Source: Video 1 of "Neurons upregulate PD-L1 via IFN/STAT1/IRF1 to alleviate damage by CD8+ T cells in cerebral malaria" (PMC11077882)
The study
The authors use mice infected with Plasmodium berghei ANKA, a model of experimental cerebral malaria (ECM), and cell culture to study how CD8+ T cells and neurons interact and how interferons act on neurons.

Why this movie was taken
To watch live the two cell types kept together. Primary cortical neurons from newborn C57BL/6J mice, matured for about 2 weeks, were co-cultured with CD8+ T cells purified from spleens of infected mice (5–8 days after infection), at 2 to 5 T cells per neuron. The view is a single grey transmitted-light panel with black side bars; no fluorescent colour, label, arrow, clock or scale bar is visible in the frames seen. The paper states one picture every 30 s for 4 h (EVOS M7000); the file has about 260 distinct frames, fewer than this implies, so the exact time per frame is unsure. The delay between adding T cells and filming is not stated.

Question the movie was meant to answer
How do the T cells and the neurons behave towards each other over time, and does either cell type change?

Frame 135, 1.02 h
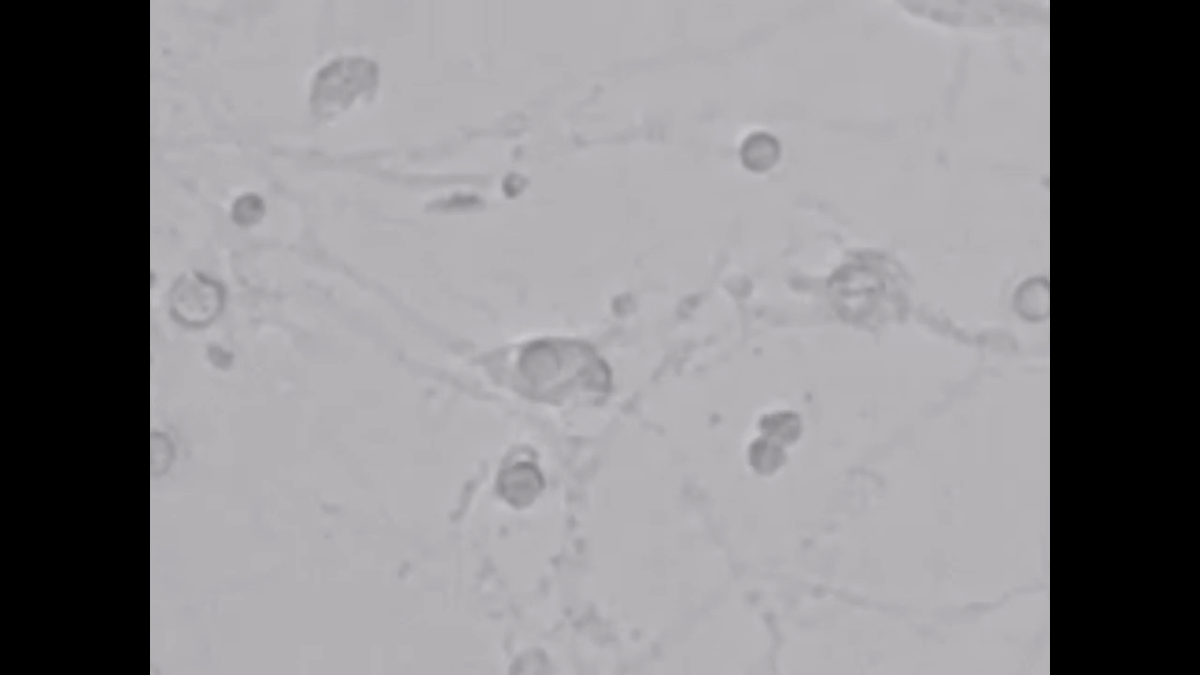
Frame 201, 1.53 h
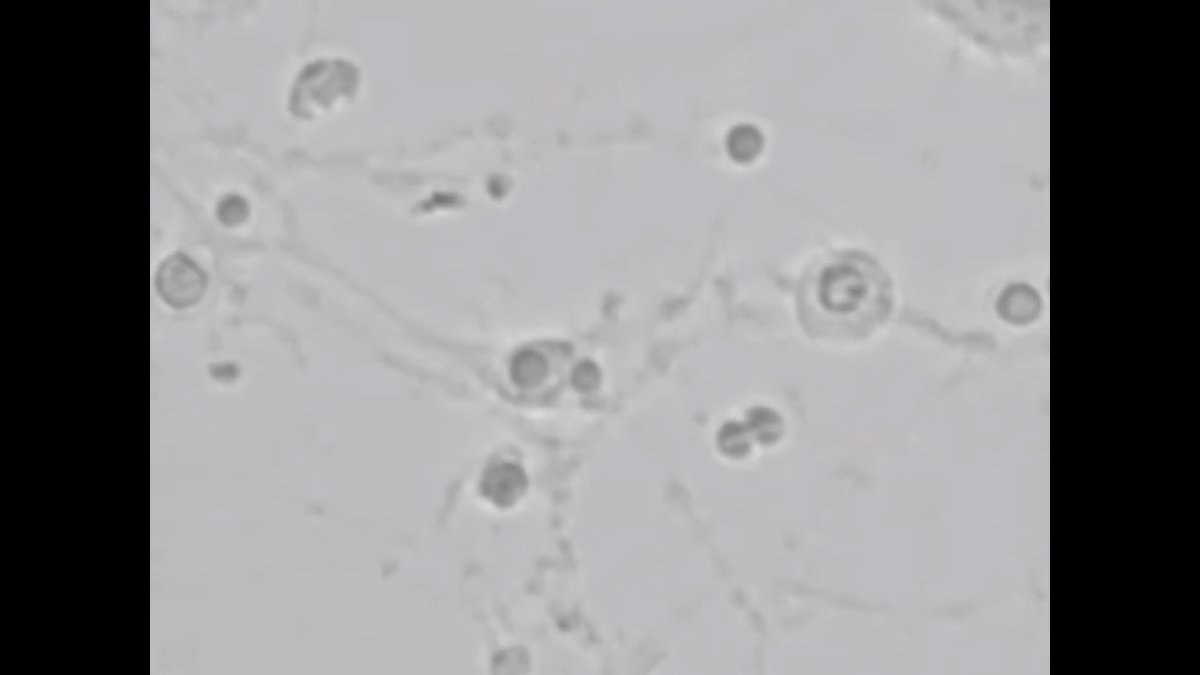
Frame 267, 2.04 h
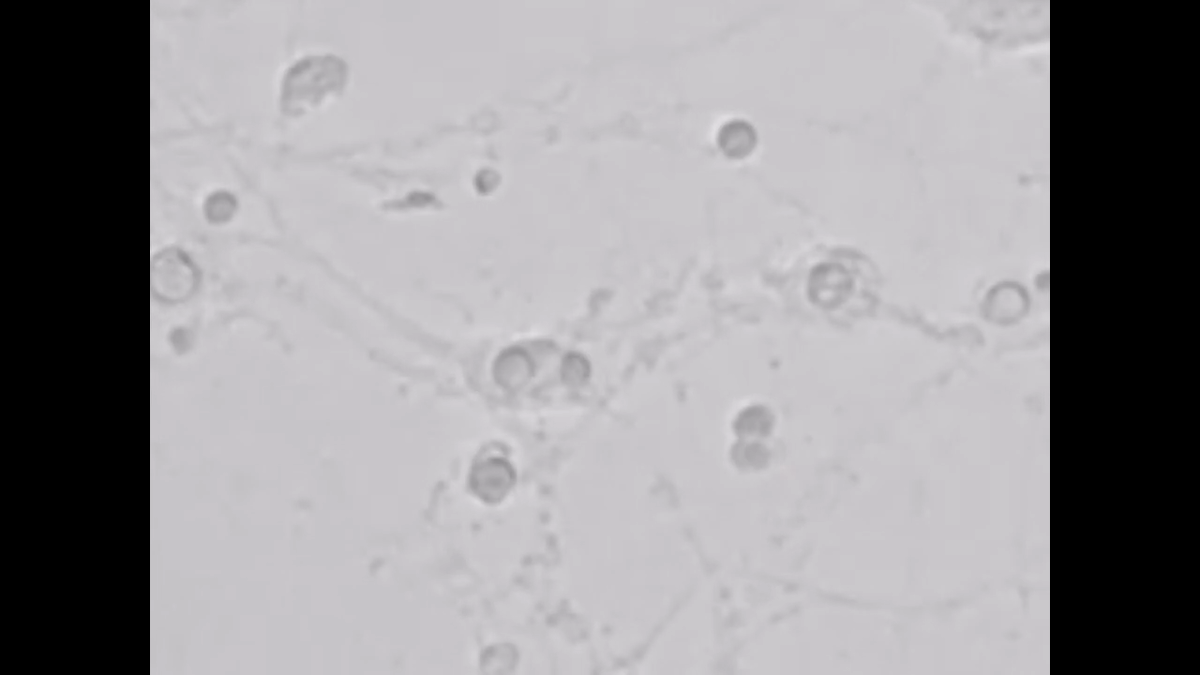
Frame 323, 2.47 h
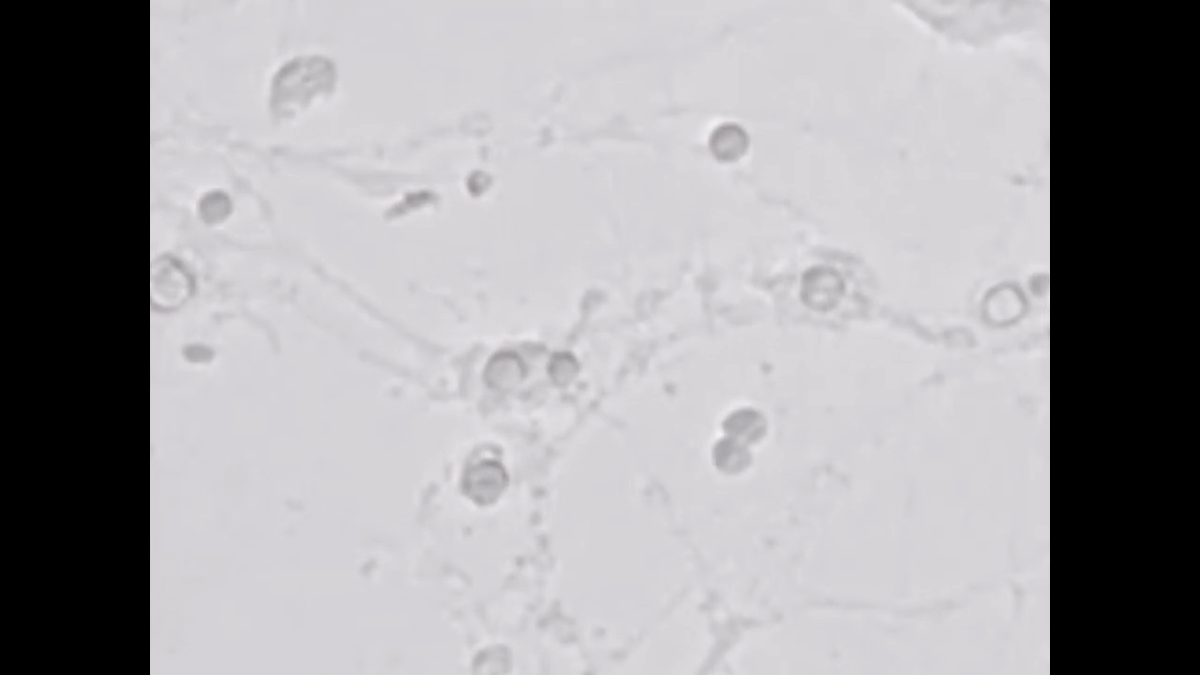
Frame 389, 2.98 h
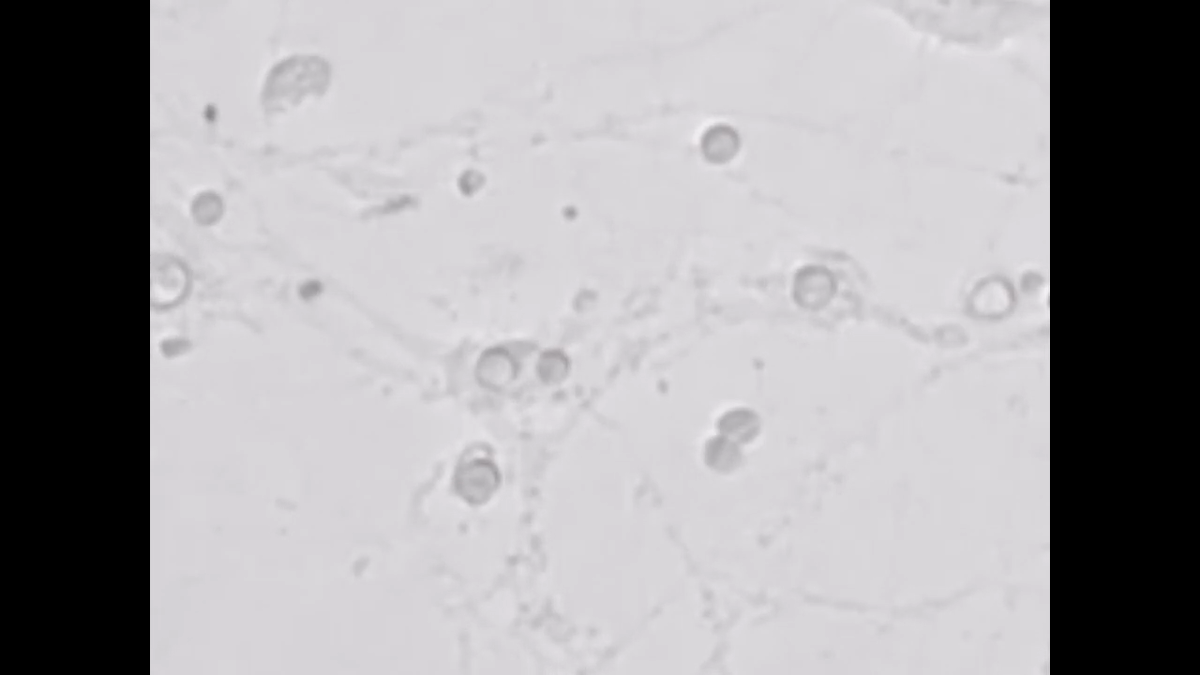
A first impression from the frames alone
The second neuron's nucleus contracts while the cell body does not, and no T cell is attached to it. Frames: the textured nucleus at 0.57 h passes through a C-shaped rim stage near 1.4-1.8 h and ends as a compact dark disc at 3.08-4.00 h. A broad pale collar of similar outer width remains in matched-focus frames, and its outer process persists. Established: apoptosis usually shrinks the whole cell, while excitotoxic injury can give a small dense nucleus in a cell body that is not shrunken. Inference: a non-contact injury (glutamate, a cytokine, light or culture stress) fits at least as well as a direct T-cell kill.

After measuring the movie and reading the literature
Untouched neuron's nucleus shrinks, cell body does not
In a movie presented as T cells killing neurons by touching them, one neuron with no visible T cell on its cell body shrinks its nucleus to about 40% of its area while its cell body keeps its size; what caused this cannot be told from the movie.

First, what cannot be tested: there is no T-cell-free movie, no conditioned-medium movie and no death reporter, so the cause is open.

What is seen is one neuron. The movie is offered as malaria-primed CD8+ T cells killing a cortical neuron by sitting on it. A second neuron, without an arrow, shrinks its nucleus from about 66 to 42 pixels across, about 40% of the starting area. Its soma does not shrink with it: circle fits give 86-100 pixels and separate radial calipers 88-100, dipping slightly early and ending a little wider. A T cell measured alongside stays at 36-40 pixels at matched focus, so this is not zoom or focus. Coarse chromatin passes through a C shape to a smooth disc. The first reader's observation is confirmed for 1 neuron.

No T cell is seen on that soma. Rings out to 95 pixels hold neurites, specks and one passing particle, while the same map shows neuron 1's T cell. A round cell beside the outer process, about 100 pixels away, and hidden contact above or below remain possible.

Neuron 1, the touched one, is not a second example. I first judged by eye that its nucleus shrank too. Measured, it is 46-48 pixels when pale and 38-44 when dark, from two different kinds of edge. It darkens; shrinkage is unproven. The disc is first measured at frame 57, with its T cell about 10 pixels away; the outlines merge at 63. That gap is too small, and the T cell was among neurites too early, to argue that change preceded contact.

The mechanism stays inferred. A small nucleus in an unshrunken soma does not single out excitotoxicity: in live cortical neurons chromatin granulation then nuclear shrinkage marks apoptosis, and necrosis-like death swells the nucleus. The slightly wider soma leans the other way. Coarse chromatin in the first frame suggests the neuron may already have been failing. In Videos 2 and 3, 0 of 3 neurons checked form such a disc, with an imperfect detector.

The paper does not mention this neuron. Its Figs 1, 2 and 6 do not separate touched from untouched neurons. It claims direct contact yet reports harmful T-cell supernatant, in a supplementary figure I could not open. The nearest opened paper shows collateral neuron death from T-cell glutamate. What is left is one live example in a malaria model: a caution about the showcase movie, not a mechanism. Filming T-cell-free and conditioned-medium wells with nuclear and caspase dyes would decide.

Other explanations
(1) Focus or halo artefact: against, matched-focus fits, constant T-cell size and a second soma method; under 0.05. (2) Final disc is a T cell on the neuron: 42 px is close to a T cell's 38 px, but it is followed continuously from the 66 px nucleus; 0.05. (3) T-cell contact on the distal process or out of plane: the round cell beside the process allows it; 0.25. (4) Excitotoxic death specifically: T-cell glutamate can kill neurons collaterally, and the soma ending 4-10% wider is compatible. Against: in live cortical neurons nuclear shrinkage marks apoptosis and nuclear swelling marks necrosis-like death, and an excitotoxicity imaging study classes large nuclei as necrotic and condensed ones as apoptotic, though excitotoxic insult can also give apoptosis. About 0.12, inside the soluble-product share. (5) Culture, light or prior sickness: coarse chromatin from frame 3; 3 of 3 neurons checked in Videos 2-3 lack the disc, mild evidence against light alone, since exposure there is not known to match; 0.4.

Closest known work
Nearest: PMC3853237 (opened, passages): CD8+ T-cell glutamate causes collateral excitotoxic death of neurons that are not the T cells' target. Same: neurons harmed near CD8+ T cells without being the target. Differs: antigen-specific T cells in brain slices, caspase-3 endpoint, no live nuclear size. Left as new: only one malaria-model example followed live, without a cause. PMC9359995 (opened): chromatin compaction then nuclear shrinkage in live cortical neurons; no T cells. PMC5690623 (opened): nuclear classes in excitotoxic cerebellar granule neurons. PMC9208218 (opened): ECM CD8+ T cells damage cortical neurons, partly rescued by a ferroptosis blocker; no single-cell timing. PMC9960285 (opened): live T cell-neuron imaging with conditioned medium, T-cell movement measured. PMC8100528 (opened): human CD8+ T cells on neurons, no neuron death in 2 h. PMC3219726 (search result only, not opened): neurons as MHC-I-dependent CD8 targets.

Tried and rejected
First soma fit locked onto an inner arc (frames 105-390) and was replaced, then checked by calipers. Neuron 1's early automatic fit was on the wrong structure; re-measuring its pale nucleus contradicted my by-eye statement that both nuclei shrink, now dropped. Its pale-to-dark change could be partly optical. A focus threshold of D<0.74 returned no frames, so a looser range was chosen by hand. Neuron 1-to-T-cell gaps (16 px at 51-53, 14 at 55, 10 at 57, 6 at 59-61, merged at 63) depend on a fixed darkness contour and are good to a few pixels. Exact minutes are not claimed because the file's timing is unsure.

